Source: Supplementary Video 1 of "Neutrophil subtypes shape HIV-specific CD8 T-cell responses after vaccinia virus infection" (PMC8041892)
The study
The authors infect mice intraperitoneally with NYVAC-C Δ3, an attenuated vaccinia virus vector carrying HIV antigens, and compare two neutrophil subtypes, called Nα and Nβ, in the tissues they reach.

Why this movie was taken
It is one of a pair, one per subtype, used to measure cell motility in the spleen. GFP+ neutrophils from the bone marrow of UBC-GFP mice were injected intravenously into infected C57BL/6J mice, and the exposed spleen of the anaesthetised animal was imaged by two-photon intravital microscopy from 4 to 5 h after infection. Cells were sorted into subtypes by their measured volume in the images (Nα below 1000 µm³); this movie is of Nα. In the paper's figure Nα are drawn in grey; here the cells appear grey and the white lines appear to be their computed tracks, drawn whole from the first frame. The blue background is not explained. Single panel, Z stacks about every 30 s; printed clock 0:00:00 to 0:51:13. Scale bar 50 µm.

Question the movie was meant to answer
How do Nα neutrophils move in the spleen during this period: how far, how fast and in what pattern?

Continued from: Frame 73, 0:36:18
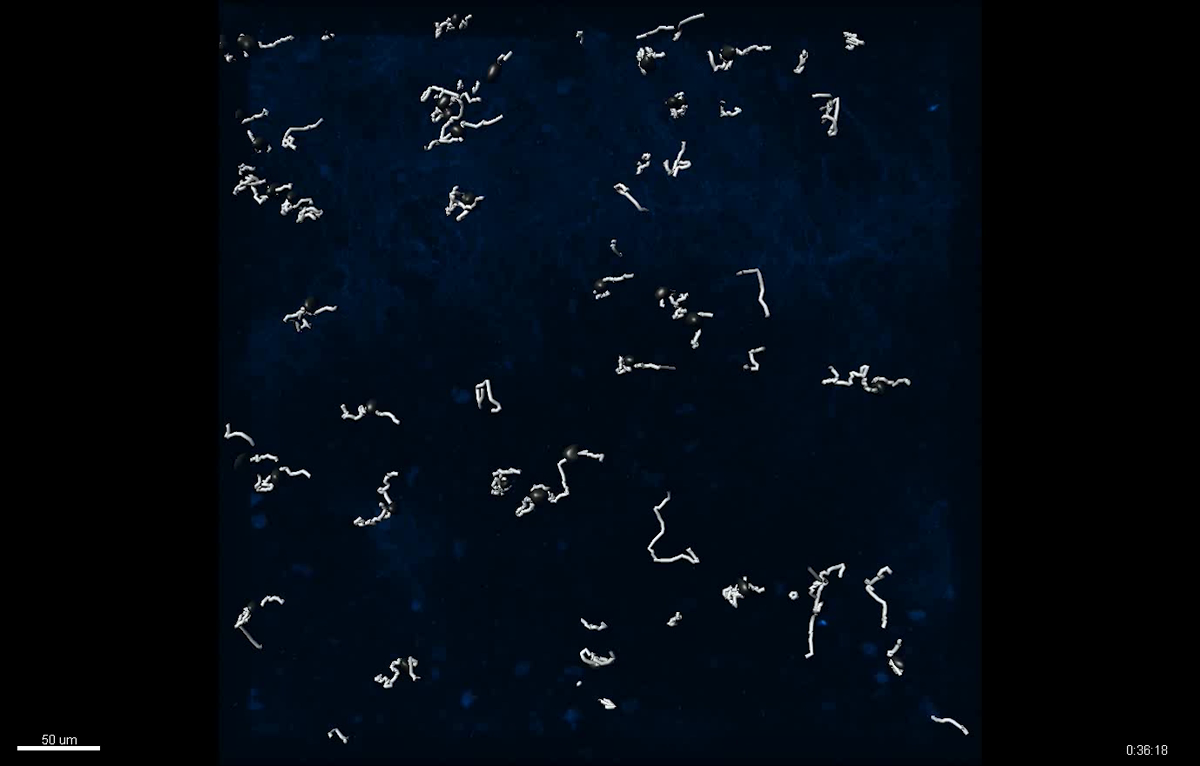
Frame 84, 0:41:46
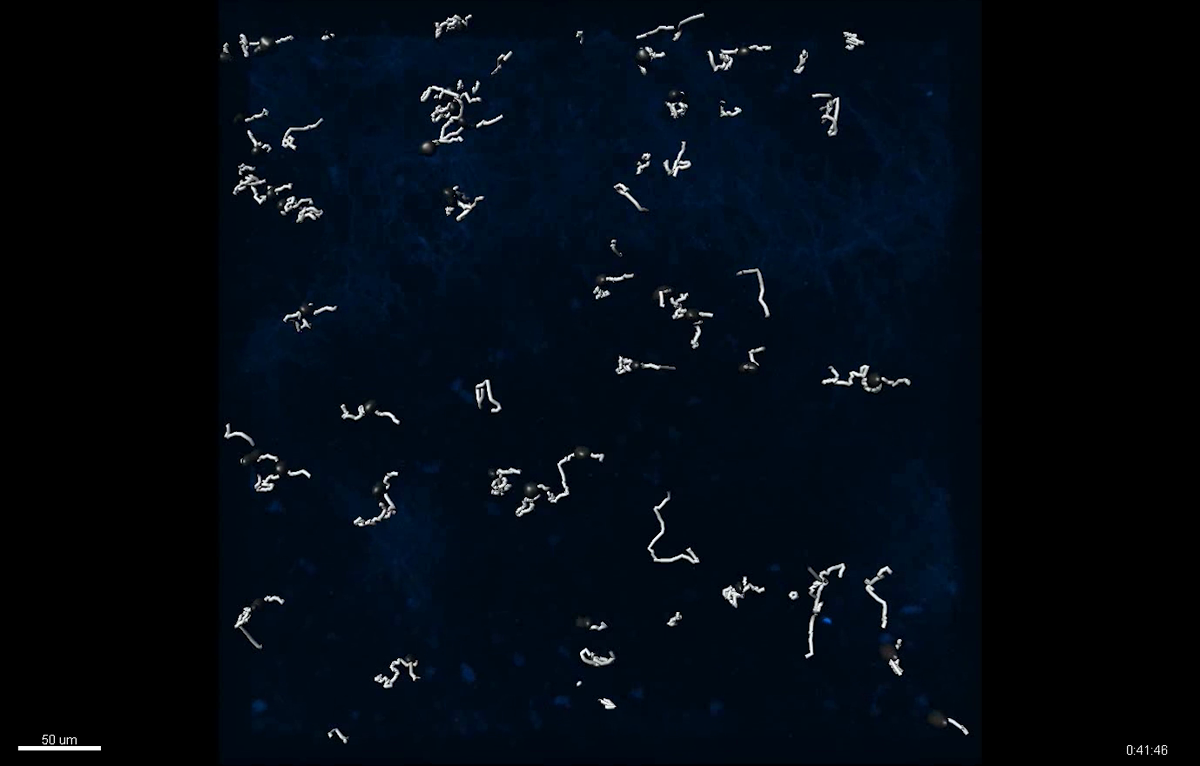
The Nα still explore locally, and most of the activity here is slow shifting plus cells entering the tracked set. The neutrophil that had stalled at the corner below the centre edges only about 5 µm farther along its short limb, while its close neighbour moves a few micrometres the other way. Uniform drift cannot explain that divergence, so some weak crawling or shape change is likely, but the earlier burst has not resumed. Farther left, another cell works about 11 µm up its track, roughly 2 µm/min, while a nearby neutrophil hardly moves. This fits slow crawling with frequent re-formation of the front.

Near the lower right edge, a neutrophil appears by 39:47 at one end of an empty track, then barely moves. Another becomes visible by 40:47 at the outer tip of the loose group's lower track and looks larger a minute later, as if more of it had come into the detected volume. It is not seen crawling toward the group, which remains loose, so recruitment or swarming is still unsupported.

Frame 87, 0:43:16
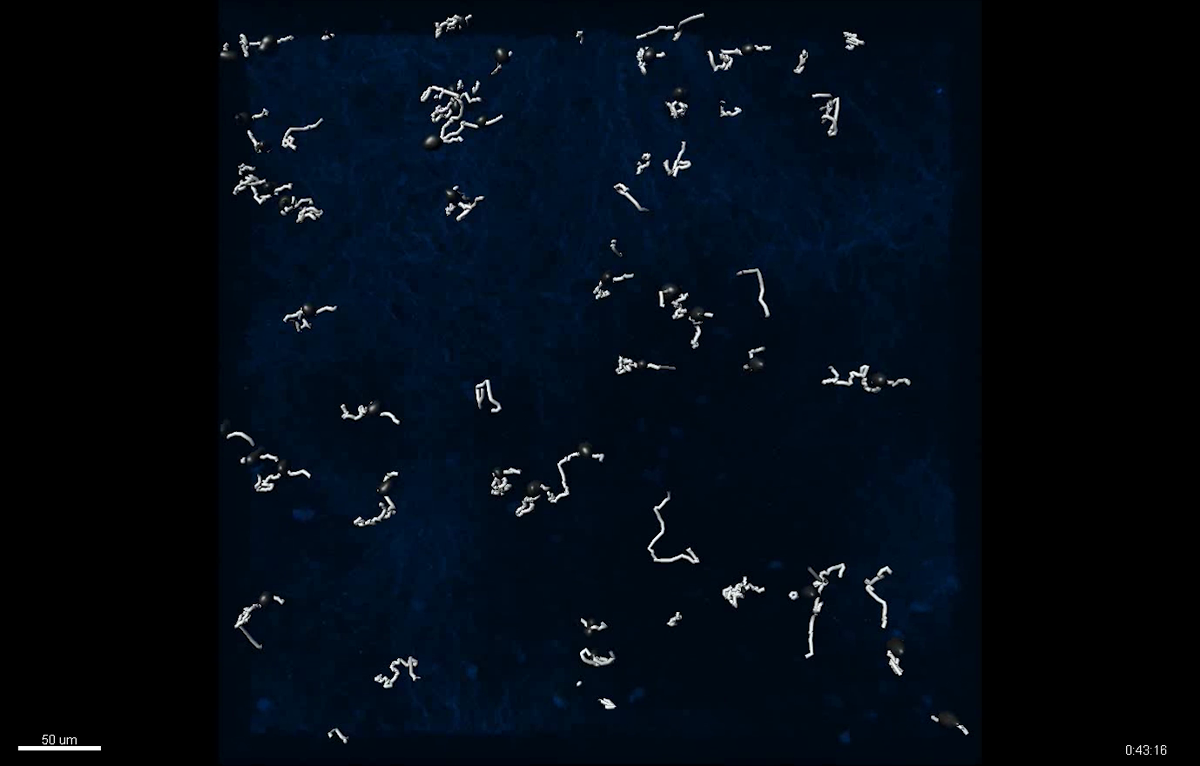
One member of the loose group makes a short run away from the others, while most of the remaining motion over this minute and a half is probably the tissue moving. The neutrophil at the branch of the group's track stretches out by 42:16, trails a thin tail at 42:46 and is about 12 µm farther along by 43:16. Common drift is only about 3 µm, so roughly 9 µm remains as crawling, near 6 µm/min. A protruding front with a rear that is slow to detach would give that tailed shape. The group is loosening, the opposite of swarming.

Neutrophils across the rest of the field, including the one stalled below the centre and its close neighbour, shift by a similar 2–4 µm in roughly the same direction. The fibrous background becomes clearer while a bright spot in the lower part of the field fades, so the imaged depth may have changed too.

The neutrophil near the lower right edge moves about 6 µm along its track, somewhat more than its neighbours, and stretches along that path, as a cell setting up a front and rear might. The step is too short to call a run.

One neutrophil comes into view just above the loose group, and another on the long upright track farther down. Neither is seen crawling in, so a depth shift is a plausible cause.

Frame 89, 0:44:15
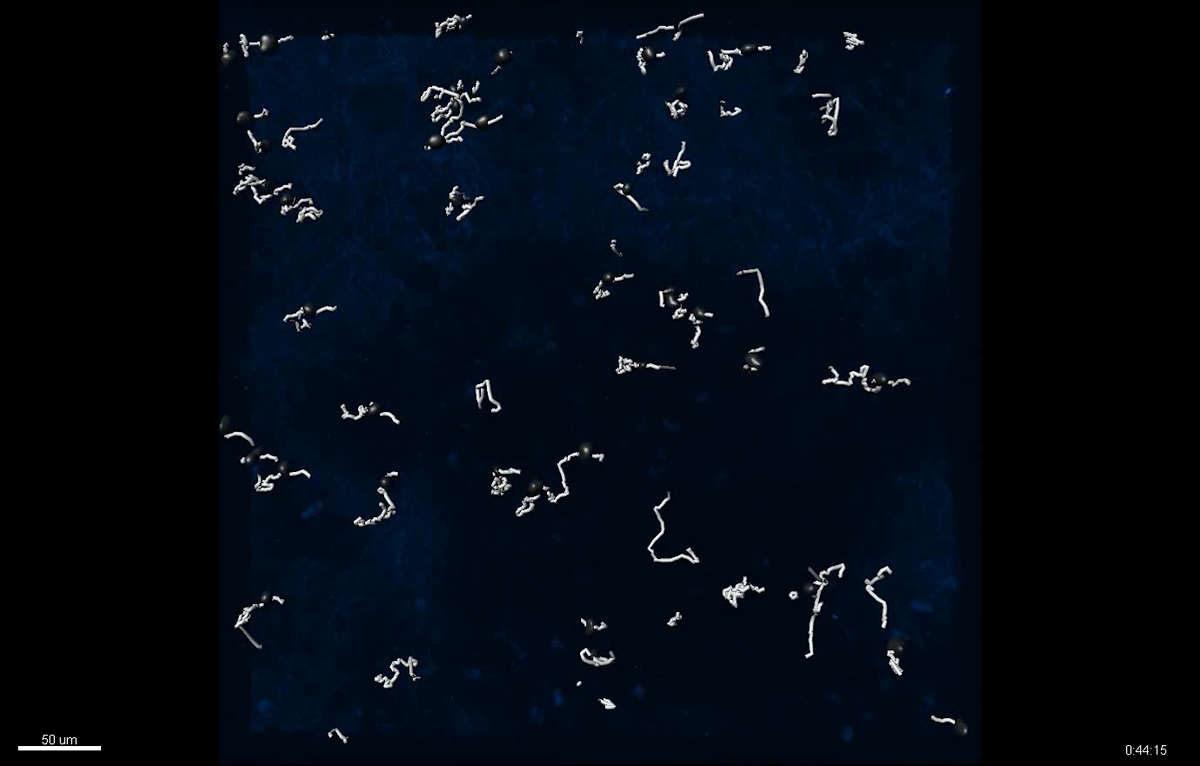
One Nα near the lower right edge builds on its earlier elongation with a short burst of crawling, while most other neutrophils barely move. It holds still for about 30 s, then advances roughly 8 µm along its track in the next 30 s. Most neighbours shift less than 2–3 µm, so uniform drift is unlikely to explain the step. The pause followed by an advance fits a newly set front and rear becoming productive, with actin protrusion ahead and contraction behind. The burst is brief, though, and clipping at the edge of the imaged volume could exaggerate it.

In the centre, one of the neighbouring neutrophils shifts about 4 µm and changes outline while the cell beside it stays in place, as in local probing. The cell stalled below the centre remains stalled.

A neutrophil appears on an empty track in the upper centre only at the end of the interval. Its arrival is not seen, and nothing converges on it, so swarming remains unsupported.

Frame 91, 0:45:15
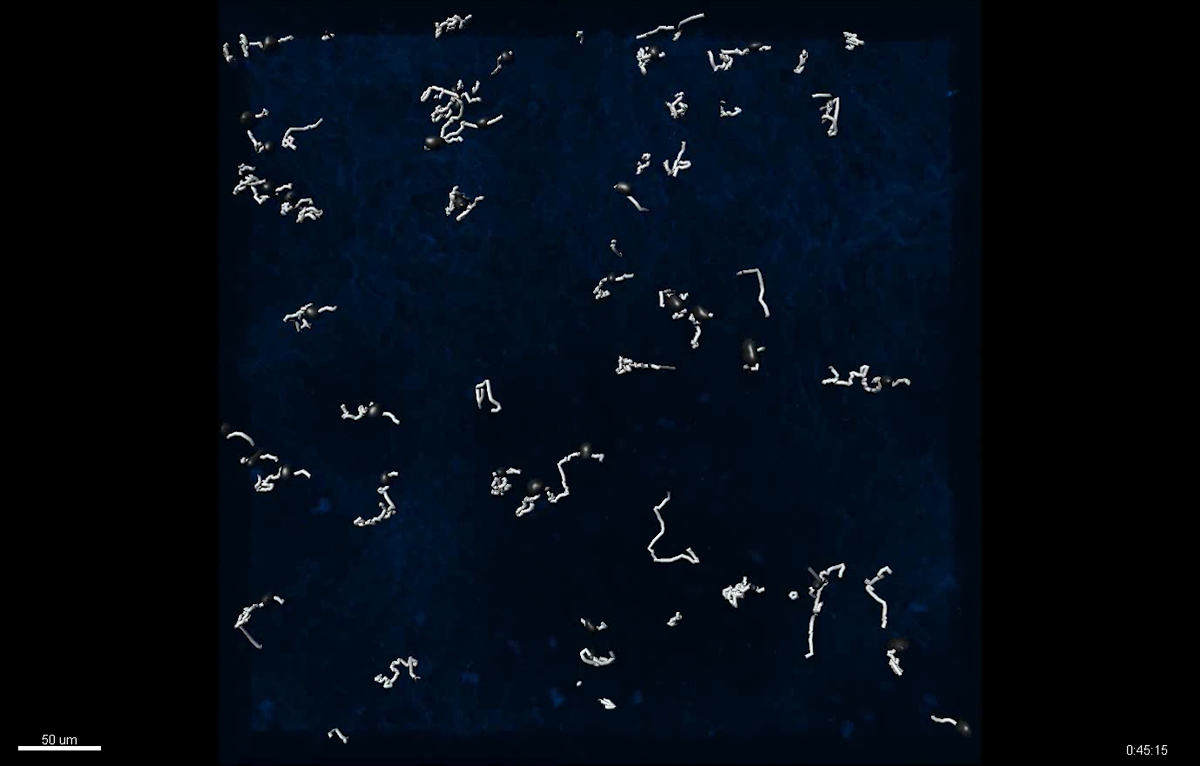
The Nα remain in their local mode, and the main change is one neutrophil altering shape without travelling. The cell just right of the central pair lengthens to about 15 µm over the minute, while its centre shifts by about 6 µm or less, mostly through that lengthening. Neutrophils elongate this way when they extend an actin-rich front while the rear is still held by adhesion or a narrow gap in the meshwork. However, its outline appears to enlarge rather than thin as it stretches, so more of the cell may have come into the detected volume. It has not yet crawled.

The neutrophil near the lower right edge did not sustain its burst: it moves only about 3 µm here, as if its front has stalled again. The cell stalled below the centre also stays put.

The neutrophil that had just appeared in the upper centre persists. Its outline grows over the minute and its middle shifts about 3 µm toward one end of its track. Growth of the outline in place fits a cell rising into the detected volume, and nothing else converges on it. The central pair draws in no other Nα.

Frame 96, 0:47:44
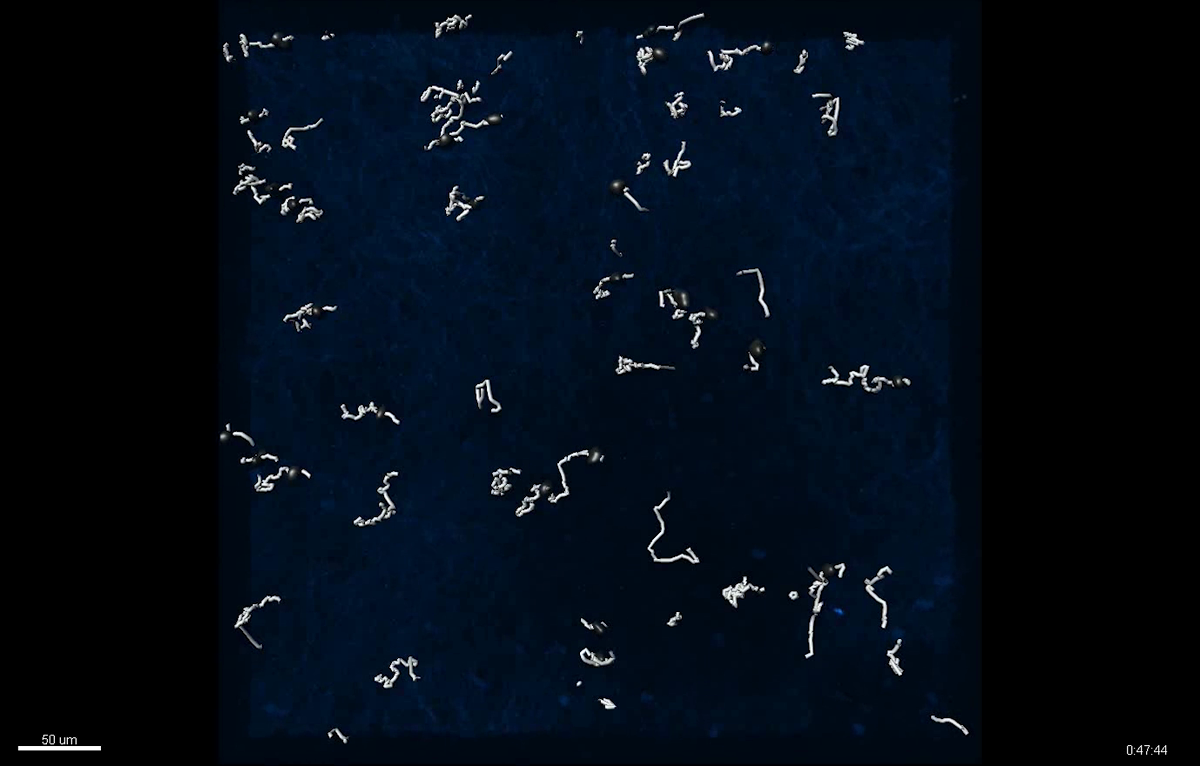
The Nα mostly remain in their local mode, and the neutrophil right of the central pair abandons its elongation instead of crawling. It stays stretched until 45:45, is compact by 46:15, and ends only about 4 µm from where it began, no more than the drift. The cell may have withdrawn an unproductive front, but part of it leaving the detected volume would look the same.

Most tracked cells, including the one stalled below the centre, its neighbour and two in the loose group, shift 4–7 µm in a common direction, as does the fibrous background, so tissue drift dominates. Two cells depart from it. The neutrophil in the upper centre moves about 3 µm the opposite way along its track, elongated for much of the interval; against tissue moving some 4 µm, that is weak but real crawling. Another, near the top of the long upright track, shifts about 11 µm partly across the drift, leaving roughly 9 µm as its own movement, or 3–4 µm/min.

The neutrophil at the lower right edge is clipped at the border and gone by 46:45, probably having left the imaged volume. Other losses occur away from the border, and no Nα converge.

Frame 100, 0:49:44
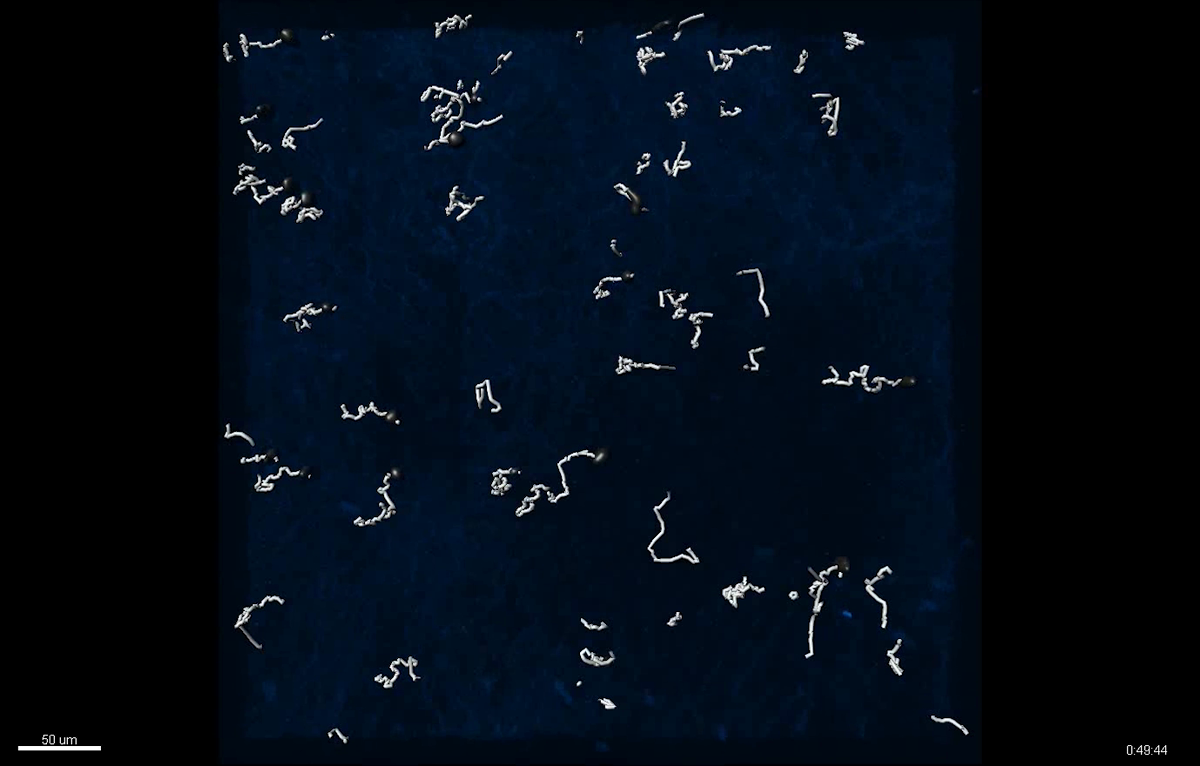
One Nα resumes productive crawling: the neutrophil in the upper centre, which had shown only weak movement, travels about 16 µm along its track. It advances little at first; at 48:44 a lobe lies ahead of the body, by 49:14 the two are joined in one clearly stretched cell, and the rest has followed by 49:44. Many other cells, the fibrous background and a bright spot shift only 4–7 µm, mostly sideways in a common direction. Drift therefore cannot explain the whole run, and roughly 12 µm remains as crawling. The elongation fits actin protrusion at a stable front with contraction behind.

The cell stalled below the centre moves no more than this drift. Its neighbour is lost by 48:14, but in the matching Nβ movie a larger object covers its position at that moment, so it was probably merged with a close Nβ or pushed past the volume cut-off. Both cells of the central pair disappear separately, as does the cell beside them that had retracted; no Nβ replaces these and none is seen crawling away, so changing depth or lost detection is likelier. A neutrophil appears at the end of an empty track farther left, but no Nα converge.

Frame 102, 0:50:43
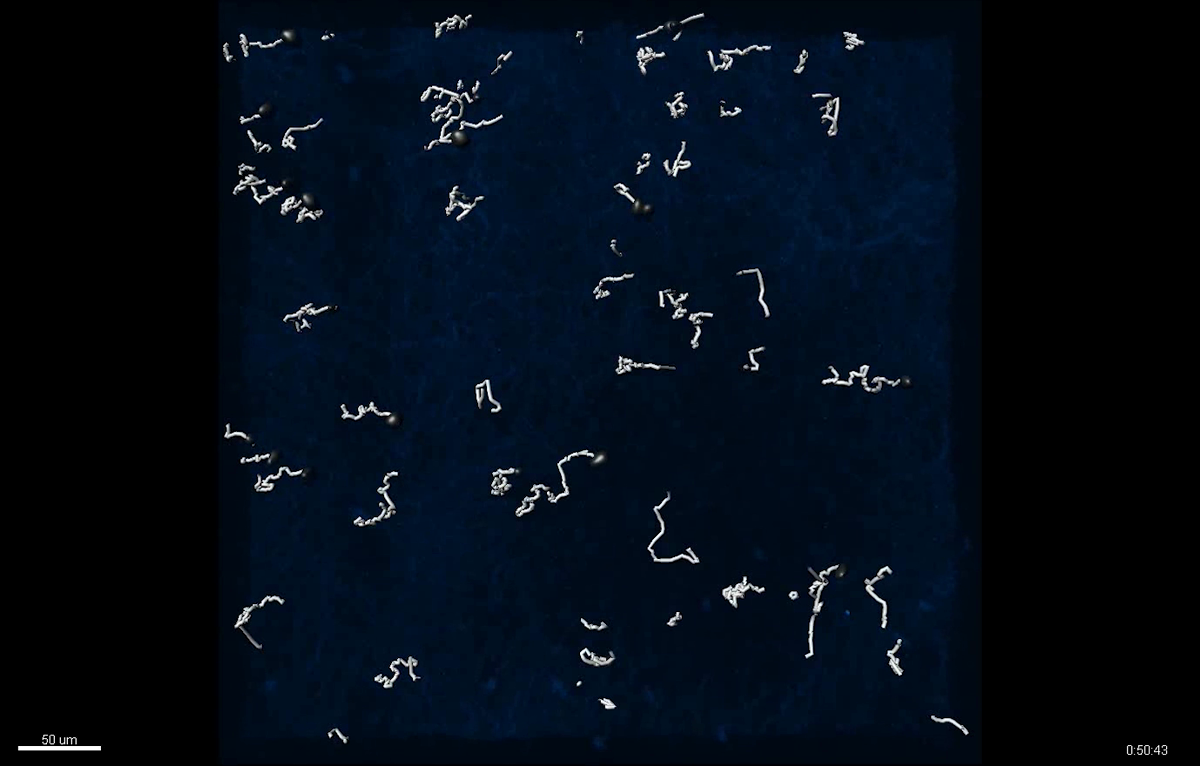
The Nα in the upper centre ends its run: it moves only about 6 µm, mostly in the first 30 s, then shortens from its stretched form. By 50:43 it sits at the end of its track as two side-by-side lobes lying across its former path. A collapsed leading front, with protrusion spreading sideways before the cell picks a new direction, would produce this shape. Two closely apposed cells rendered as one object remain possible.

Most other neutrophils, including the one stalled below the centre, shift less than about 3 µm, so the common drift of the last few minutes has also eased.

Two slow cells, one left of the stalled cell and one near the centre, are lost without crawling away. The bright spot in the lower part of the field fades too, which fits a small depth change. Near the right side, a neutrophil seems to drop out at 50:14 and return in place, supporting lost detection for some disappearances. No cells converge.

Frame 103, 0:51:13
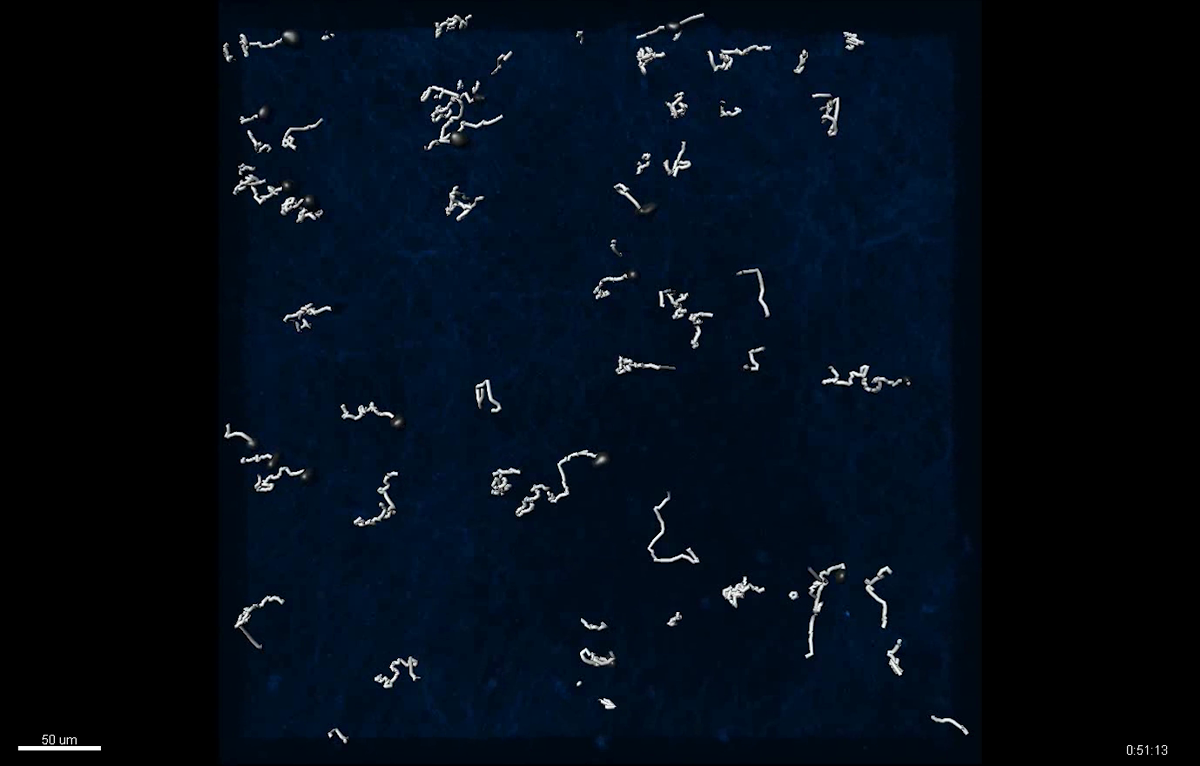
The Nα end the recording in their local mode: over these last 30 s no neutrophil crawls productively, and most shift less than about 3 µm. The neutrophil in the upper centre stays at the end of its run, but its two lobes now form one smooth, elongated outline across its former path. This favours one cell changing shape and perhaps reorienting over two apposed cells, though a rendering change could look similar. It has not yet set off.

A small neutrophil appears at the end of an empty track near the centre, and one farther left shrinks almost from view. Neither crawls in or away, so depth or detection changes are likely.

Across the 51 minutes, these Nα mostly probe locally, with a few cells making bursts at roughly 5–10 µm/min, and they form no swarm among themselves. That suggests intermittent polarity, perhaps limited by adhesion or meshwork, without a strong shared gradient. The larger Nβ share this tissue but are hidden here, so contacts between the subtypes go unseen. Drift, broken tracks and cells crossing the volume cut-off mean true crawling remains uncertain for slow cells.

